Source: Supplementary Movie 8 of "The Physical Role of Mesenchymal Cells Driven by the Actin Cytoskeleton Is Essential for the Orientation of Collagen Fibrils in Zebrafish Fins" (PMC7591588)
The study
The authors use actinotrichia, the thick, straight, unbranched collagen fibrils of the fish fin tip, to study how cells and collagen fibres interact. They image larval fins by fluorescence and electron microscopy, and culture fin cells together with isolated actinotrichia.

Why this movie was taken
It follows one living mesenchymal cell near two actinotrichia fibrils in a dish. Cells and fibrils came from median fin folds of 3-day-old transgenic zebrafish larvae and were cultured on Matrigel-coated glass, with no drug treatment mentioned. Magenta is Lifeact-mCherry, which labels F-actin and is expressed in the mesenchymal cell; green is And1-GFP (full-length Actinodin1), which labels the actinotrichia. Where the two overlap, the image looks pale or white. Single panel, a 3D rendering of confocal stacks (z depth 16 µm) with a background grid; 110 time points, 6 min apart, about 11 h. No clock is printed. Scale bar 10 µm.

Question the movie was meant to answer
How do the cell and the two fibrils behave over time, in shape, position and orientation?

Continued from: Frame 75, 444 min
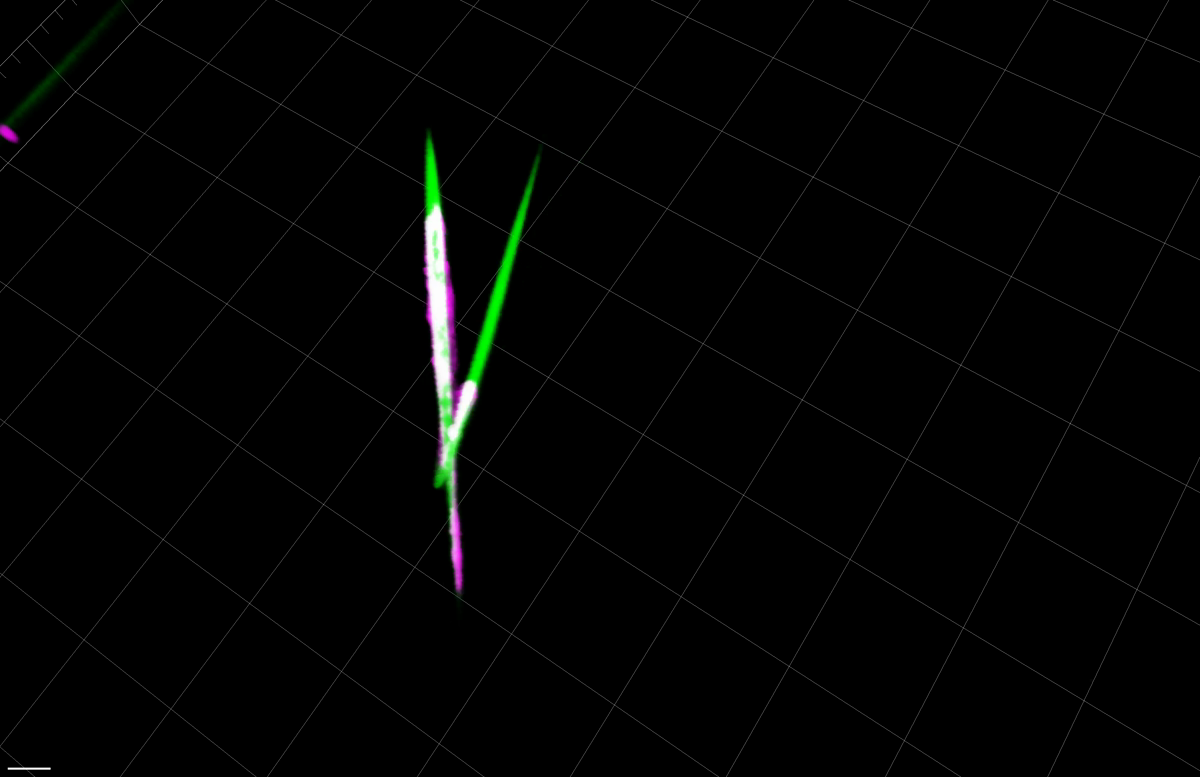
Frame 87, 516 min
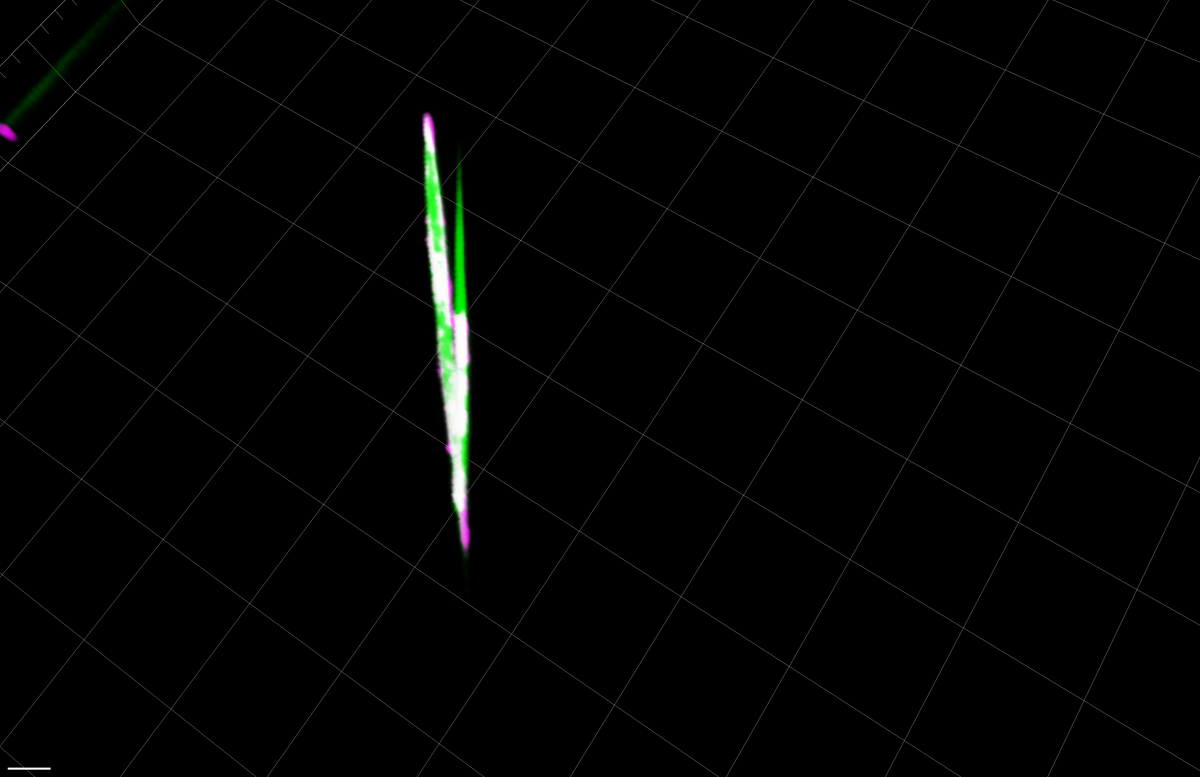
The cell almost completes the alignment of the two actinotrichia, bringing them side by side. The angle closes from about 20° to 4–5°, in steps: to roughly 13° by 456 min, to 9° by 480 min, a pause, then nearly parallel after 504 min. The second fibril does almost all the turning. In the last step its far end moves inward while its stub swings the other way, turning the crossing into a side-by-side fit.

The Lifeact-bearing branch gains about 20 µm along the second fibril, including about 7 µm during the later pause, before the final closure. Adhesive spreading that builds grip for later actomyosin pulling fits this order, although fibrils brought close could also settle together passively.

The cell's opposite end re-covers its whole fibril tip by 504 min. Its leading process withdraws unevenly by about 10 µm, yet the cell lengthens from about 92 to 104 µm. Alignment therefore accompanies spreading over both rods, not whole-cell shortening. Both rods stay straight.

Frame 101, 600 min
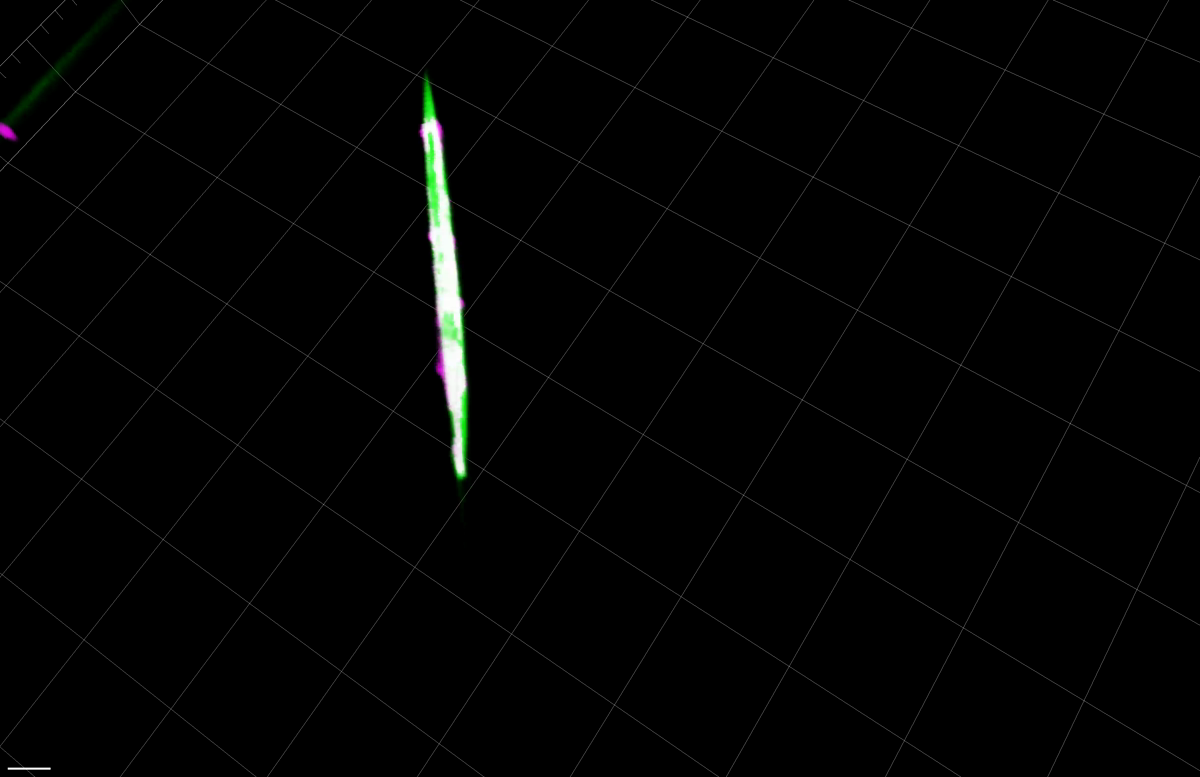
The cell finishes bundling the two actinotrichia, then contracts along the pair and appears to draw it rearward. By 528 min the remaining angle has narrowed to about 3° and the branch has gained roughly 7 µm. By 546 min Lifeact also marks the second fibril near its far tip, and by 558 min the rods are too close to resolve separately. The cell is still about 100 µm long at 546 min, so final closure again precedes whole-cell shortening.

It then shortens to about 83 µm, mostly by 588 min. Its rear nearly holds its place in the dish while about 10 µm of And1-GFP-labelled tip slides out past it. The bundle's opposite bright end, which the second fibril's stub had formed, moves rearward only about 6 µm. The first rod therefore probably slips a few micrometres along the second, even as they stay parallel. The leading process withdraws about 17 µm, until the cell ends near that stub. As around 342 min, this fits a front gripping fibrils while actomyosin pulls them past a Matrigel-held rear, though passive sliding remains possible. The bundle stays straight and does not reopen.

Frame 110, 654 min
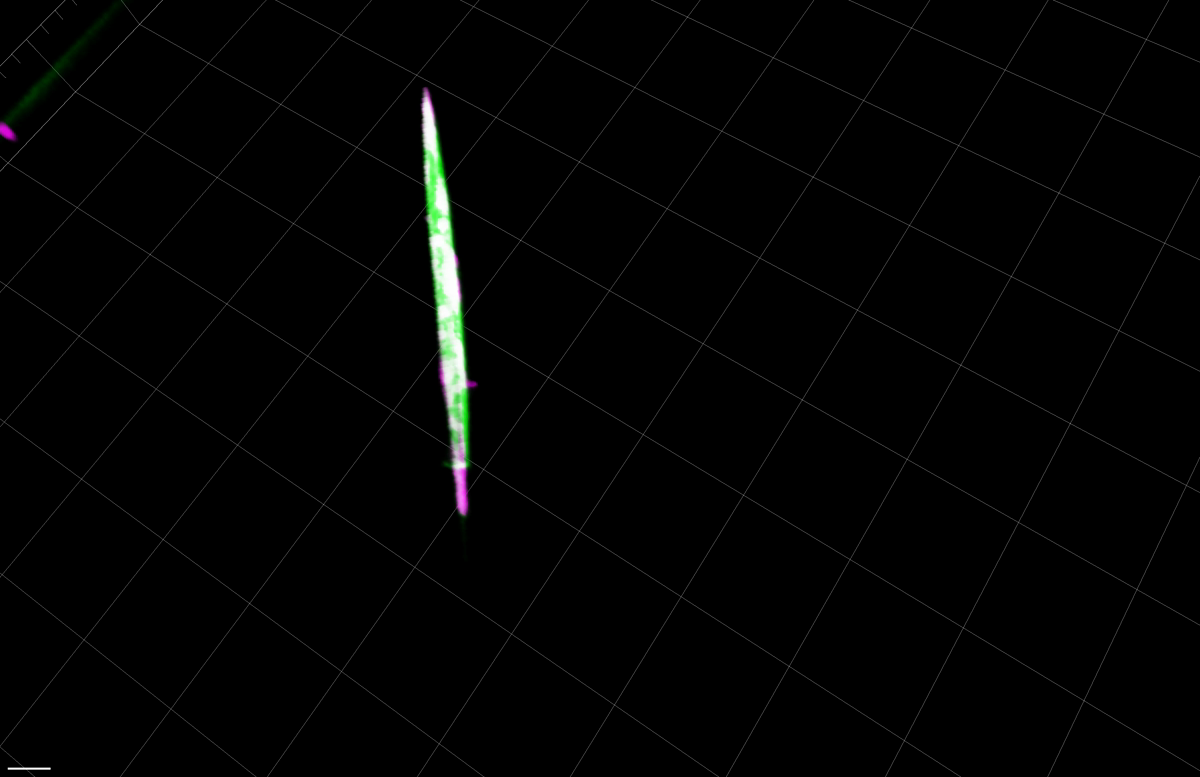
The cell re-extends from both ends along the bundled actinotrichia, and the pair stays aligned while it does so. Its rear spreads first, re-covering the bare And1-GFP-labelled tip between about 618 and 636 min. The front forms a small Lifeact-rich knob at 636 min, then pushes a process about 9 µm outward, lengthening the cell from roughly 83 to 99 µm. Lifeact becomes patchier along the rods, probably as the cell thins. Small side protrusions find no other fibril.

The bundle turns less than 1°, so alignment outlasts the earlier contraction. Adhesion spanning both rods probably maintains it, though Matrigel or fibril-to-fibril sticking could too. The bright bundle's ends approach each other by a few micrometres, perhaps through slight sliding between rods or tilt. The faint And1-GFP tail beyond the front moves outward with the process, so it probably follows the cell's end and does not report fibril position.

Over 11 h, the cell repeatedly stretches and shortens while the rods stay straight but change position and orientation, supporting cell-driven alignment without proving the force source.

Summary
One mesenchymal cell stretches along an actinotrichium, holds a second at their crossing and eventually bundles both. Actomyosin pulling through adhesions probably supplies the force, since Lifeact marks the sites where the cell meets the fibrils. At first the spindle-shaped cell lies on one fibril at about 60° to the other, and the angle swings back and forth, peaking near 72° (0–246 min). In this period the cell also slides rearward together with its own fibril by 6–7 µm (84–126 min). A branch onto the second fibril's short arm then accompanies rapid folding to 48° by 258 min. It retracts, but the angle continues down to about 36° by 318 min. The fibrils next move as a coupled pair while the cell shortens to about 63 µm by 366 min, then re-extends by 414 min. From 426 min it contacts the long arm, spreads along it and closes the angle to 4–5° by 516 min. The bundle stays aligned while the cell shortens and re-extends, ending near 99 µm at 654 min.

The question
The movie answers the descriptive question clearly and the mechanical one partly. The cell remains elongated but repeatedly lengthens and shortens, branches, and finally spans both fibrils. The fibrils stay visibly straight while they rotate, shift and become parallel. Compare 0 min (about 60°), 246 min (67°), 330 min (36°), 414 min (31°) and 654 min (aligned). The view is oblique, but correcting for it changes these angles by less than 3°. The branch frames at 258 and 432–444 min best link cell contact to alignment. The 258 min fold is the weaker case, because a loose fibril fragment drifts about 24 µm in the same 6 min and in a similar direction. After about 270 min the distant fibril stays still, so flow is less likely for the later turns. Force is not measured, adhesion and myosin are unlabelled, and there is no cell-free or inhibitor control. A companion movie with two cells and three fibrils also shows a Lifeact-filled fork closing, but it has no cell-free pair either. Passive drift or fibrils sticking together therefore remain possible contributors.

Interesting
1. The short-arm branch is lost within 12–18 min and a long-arm touch at 390 min within about 6 min, whereas the long-arm branch from 426 min precedes lasting alignment. Longer contact may provide leverage and stable adhesion. Moderately sure of the sequence, unsure of the cause. Test: label paxillin and myosin, and cut each branch by laser.

2. From 318 to 348 min the tip of the cell-bearing fibril slides about 15 µm past a rear edge that stays within 1–2 µm of its place, and the slide continues more weakly to 366 min. The same pattern returns around 550–590 min. The cell may haul fibrils along their length as well as rotate them. Fairly sure of the relative motion, less so of active hauling. Test: bleach marks on the fibrils, traction microscopy, and blebbistatin.

3. The cell lengthens and shortens repeatedly, yet major closure at 432–516 min occurs as it lengthens overall. Local contraction between branches may align fibrils separately from whole-cell shortening. Fairly sure of the timing, unsure of the mechanism. Test: local myosin inhibition in the fork versus the rear, across many cells, with cell-free fibril pairs as controls.

